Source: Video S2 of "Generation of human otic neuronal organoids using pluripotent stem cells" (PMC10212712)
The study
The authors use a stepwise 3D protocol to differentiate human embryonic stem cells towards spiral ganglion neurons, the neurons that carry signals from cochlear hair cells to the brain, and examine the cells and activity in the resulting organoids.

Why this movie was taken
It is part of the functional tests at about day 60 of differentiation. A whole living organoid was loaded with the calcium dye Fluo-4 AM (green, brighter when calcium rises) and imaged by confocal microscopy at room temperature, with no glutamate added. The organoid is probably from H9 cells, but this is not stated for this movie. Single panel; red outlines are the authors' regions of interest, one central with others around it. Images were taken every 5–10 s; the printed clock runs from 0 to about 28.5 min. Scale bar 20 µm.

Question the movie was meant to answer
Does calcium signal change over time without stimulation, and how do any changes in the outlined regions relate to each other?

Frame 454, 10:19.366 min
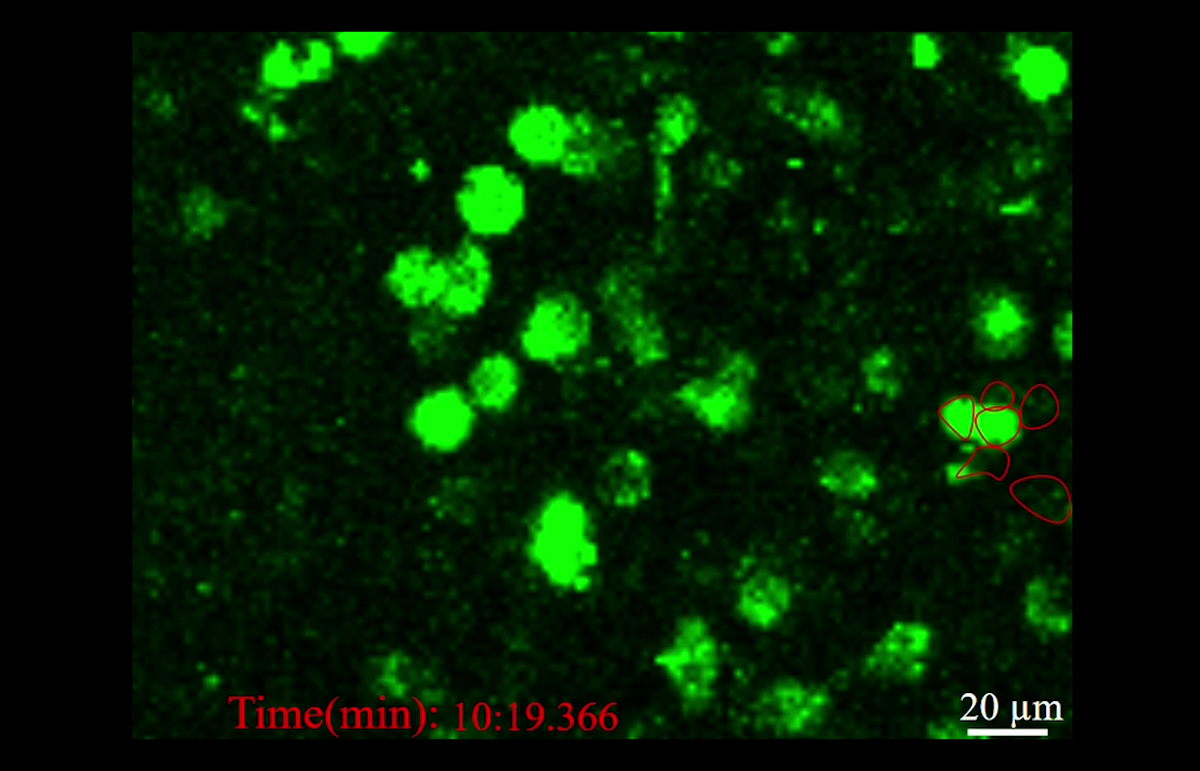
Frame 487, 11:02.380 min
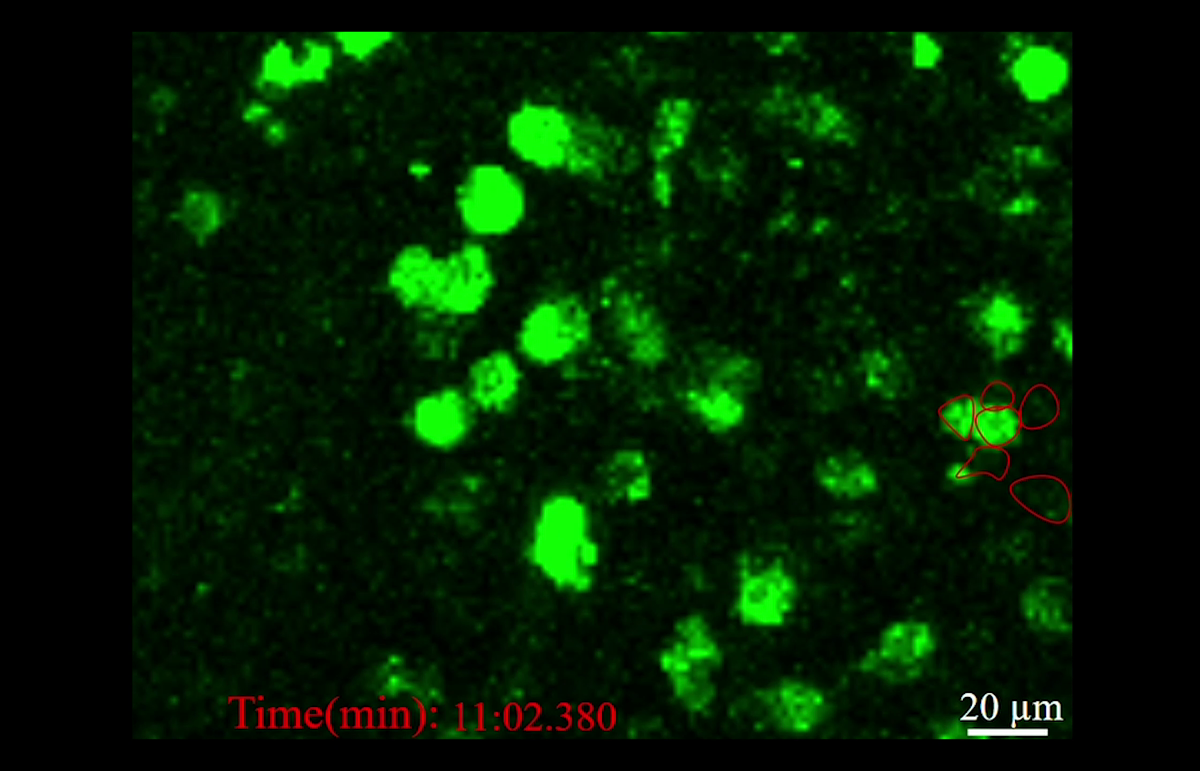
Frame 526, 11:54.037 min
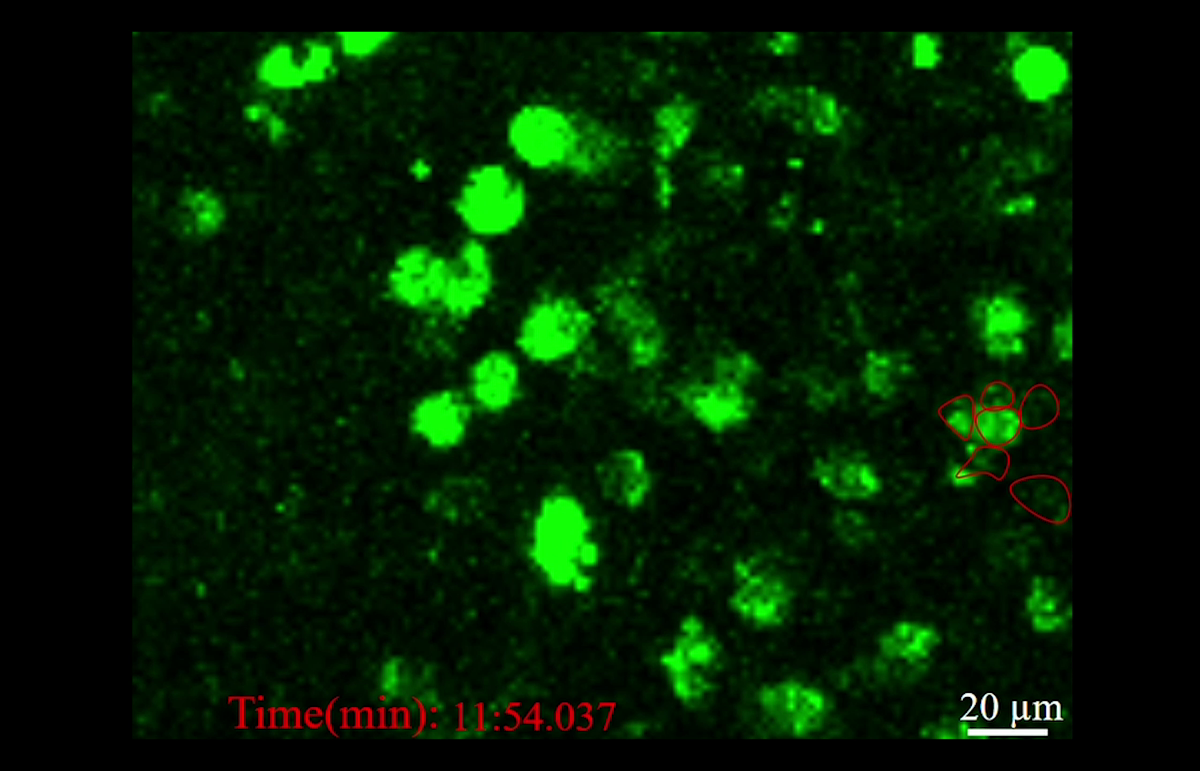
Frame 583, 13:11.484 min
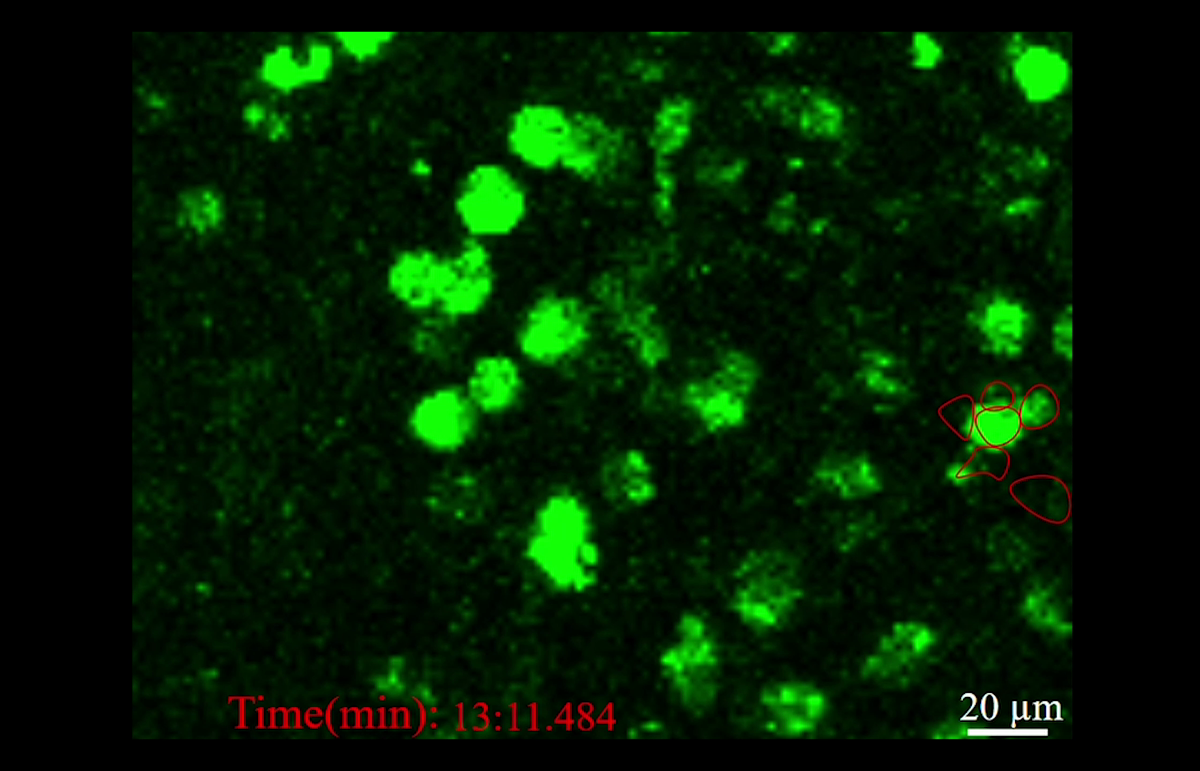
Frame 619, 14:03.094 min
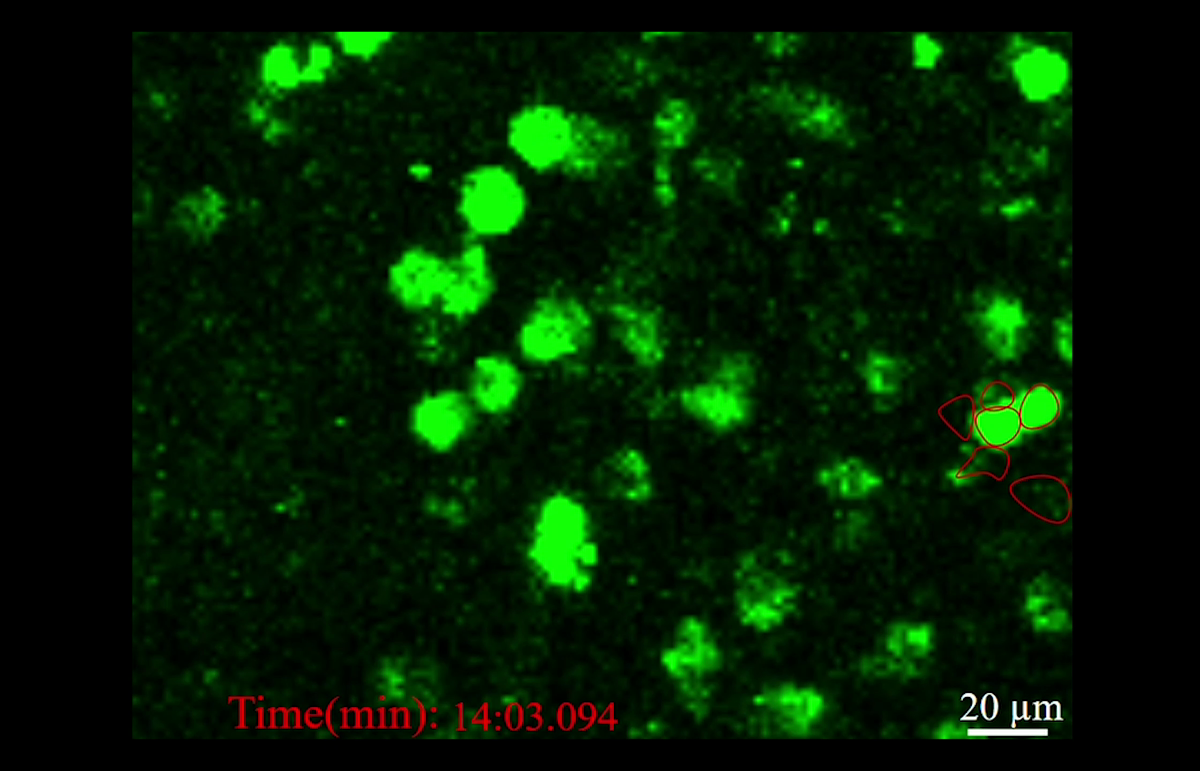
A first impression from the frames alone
Neighbours start to rise before the central cell in several paired events. Seen: the left cell ramps from 9:53 for about 25 s before both cells saturate at 10:19. The lower cell is about 40% filled at 26:05, when the central cell is at its dimmest, and both are full at 26:31. The upper-right cell has a small foot from 7:18 before the joint jump at 7:44. Inference: the central cell looks more like a hub triggered by individual neighbours, or a co-receiver of an unseen input, than a driver. Light spill cannot explain a rise that precedes the bright cell. Limits: 8.6 s sampling, clipping, and a high noisy baseline in the central cell that could hide an equally small foot.

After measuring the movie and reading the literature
Some neighbour cells brighten before the supposed leader
In 2 of 10 joint calcium events measured in two cell clusters from human inner-ear nerve organoids, a surrounding cell clearly began to brighten about 17 to 26 seconds before the central cell that the authors describe as the sender, and 2 more events lean the same way.

Cause was not tested: nothing was blocked or stimulated, cell types are unknown, and images are about 8.6 s apart. What can be judged is the order in which cells brighten.

The authors describe 'rosettes' in day-60 otic neuronal organoids in which a core cell fires to its neighbours, and draw arrows outward. The first reader suspected the opposite order. I measured every outlined cell and scored ten paired events in two clusters: neighbour clearly first 2, leaning that way 2, ties 3, weak, noisy or unreadable 3.

In the main movie (five events) the clear case is the left cell: it climbs for three samples, about 26 s, while the central cell stays at baseline, then both saturate at frame 454. The upper-right event at 583 leans the same way with a small foot. The upper-right foot before 7:44 is too small against central noise. The lower cell's first event is a tie, and its late event cannot be read because the centre was already clipped. So one of the three events named by the reader is confirmed.

Video S3 offers a core that is not saturated at rest. The bottom cell, measured in the half away from the core, rises for about 17 s while the core stays flat; the top cell leads by one sample; two right-cell events tie and one left-cell event is noisy. Against the reading, the core rises first or alone at frame 301 of S3, the left cell's outer half follows the core by one sample at 871, and in the main movie the core fires alone near frames 61-118. 

Artefacts look unlikely for the two clear events. Lateral drift is below a pixel, and no false feet appeared in 216 overlapping quiet windows, which I chose from the main-movie traces. A scan of S3 flagged six frames with a neighbour up and the core not; five were followed by a core rise, one was not. In S2 the neighbour brightens first on its contact side, so a thin core process in the outline is possible there; S3 bottom does not show this.

A shared signal reaching the neighbour first would look the same as triggering. Fig 7C shows ROI4 rising just before its dashed line, undiscussed. Supporting cells driving receptor cells by ATP and two-way glia-neuron signalling are known. What is left as new is narrow: in the paper's own two rosettes, two of ten events clearly run against the stated direction.

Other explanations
(a) Shared unseen input reaching the neighbour sooner or at lower threshold: FOR, graded foot then joint steep rise; AGAINST, no consistent leader elsewhere in the field, though out-of-plane sources cannot be seen. About 0.35. 
(b) Core first with its foot hidden by clipping or noise: FOR, cannot be excluded for S2 events at 340 and 1168, and core noise is 11-59% of its clipped amplitude across S2; AGAINST, S3 bottom (core noise 3%) and the +60 and +88 count feet in S2 left (2-3 core SD). About 0.1 for the 2 clear events. 
(c) Spill, or a thin core process inside the neighbour outline: FOR, in S2 events the contact-facing third brightens first and the left cell's contact side rose slightly in the core-only event; AGAINST, core flat during feet, low slopes, S3 bottom foot in the outer half. About 0.15. 
(d) Drift or focus: AGAINST, below 1 px; axial motion not measured. About 0.03. 
(e) Core drives neighbours (authors): FOR, core-only and core-first cases, and the ties cannot exclude it; AGAINST as a fixed rule, the 2 clear events.

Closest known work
Nearest: PMC13237392 (passages opened, review): supporting cells in the developing cochlea release ATP and drive calcium waves that excite neighbouring hair cells. Same: a neighbour leads a receiver. Differs: mouse organ of Corti, known mechanism. 
PMC4064533 (passages opened): sensory-ganglion satellite glia and neurons signal both ways, citing Suadicani 2009, which I did not open. Differs: nodose ganglion, channel opening. 
PMC11024818 (passages opened): DRG satellite glia mostly not locked to neuronal firing; speaks against assuming a general glia-neuron lock. 
PMC12866767 (passages opened): otic neuronal spheroids, Fluo-4 at 0.2-3 Hz, GDP-like events, no rosette onset order in the passages read. 
PMC10212712 (source): same cells, opposite direction asserted. 
Search hits only: PMC10060658, PMC6739638, PMC13124488. 
Left as new: only that, in this paper's own two rosettes, 2 of 10 events run clearly opposite to the stated direction.

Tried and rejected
Lower-cell event at 26:05 as evidence: rejected, centre clipped. A general 'neighbours lead' rule: rejected, 3 ties of 10 and core-first or core-alone cases. Contact-edge start as a rule: near third leads in S2 but not in S3 bottom. Fraction-of-peak comparison in S2: centre noise 11-59% of its clipped amplitude, uninformative; usable in S3 bottom (3%). A visible common leader: none consistent. Small S3 neighbour bumps under core peaks: not counted, may be spill. Onset baselines for the S2 centre sometimes include earlier activity, which raises its SD; shorter baselines did not change the reading of the left event. Video S1: no core-and-neighbour outlines.

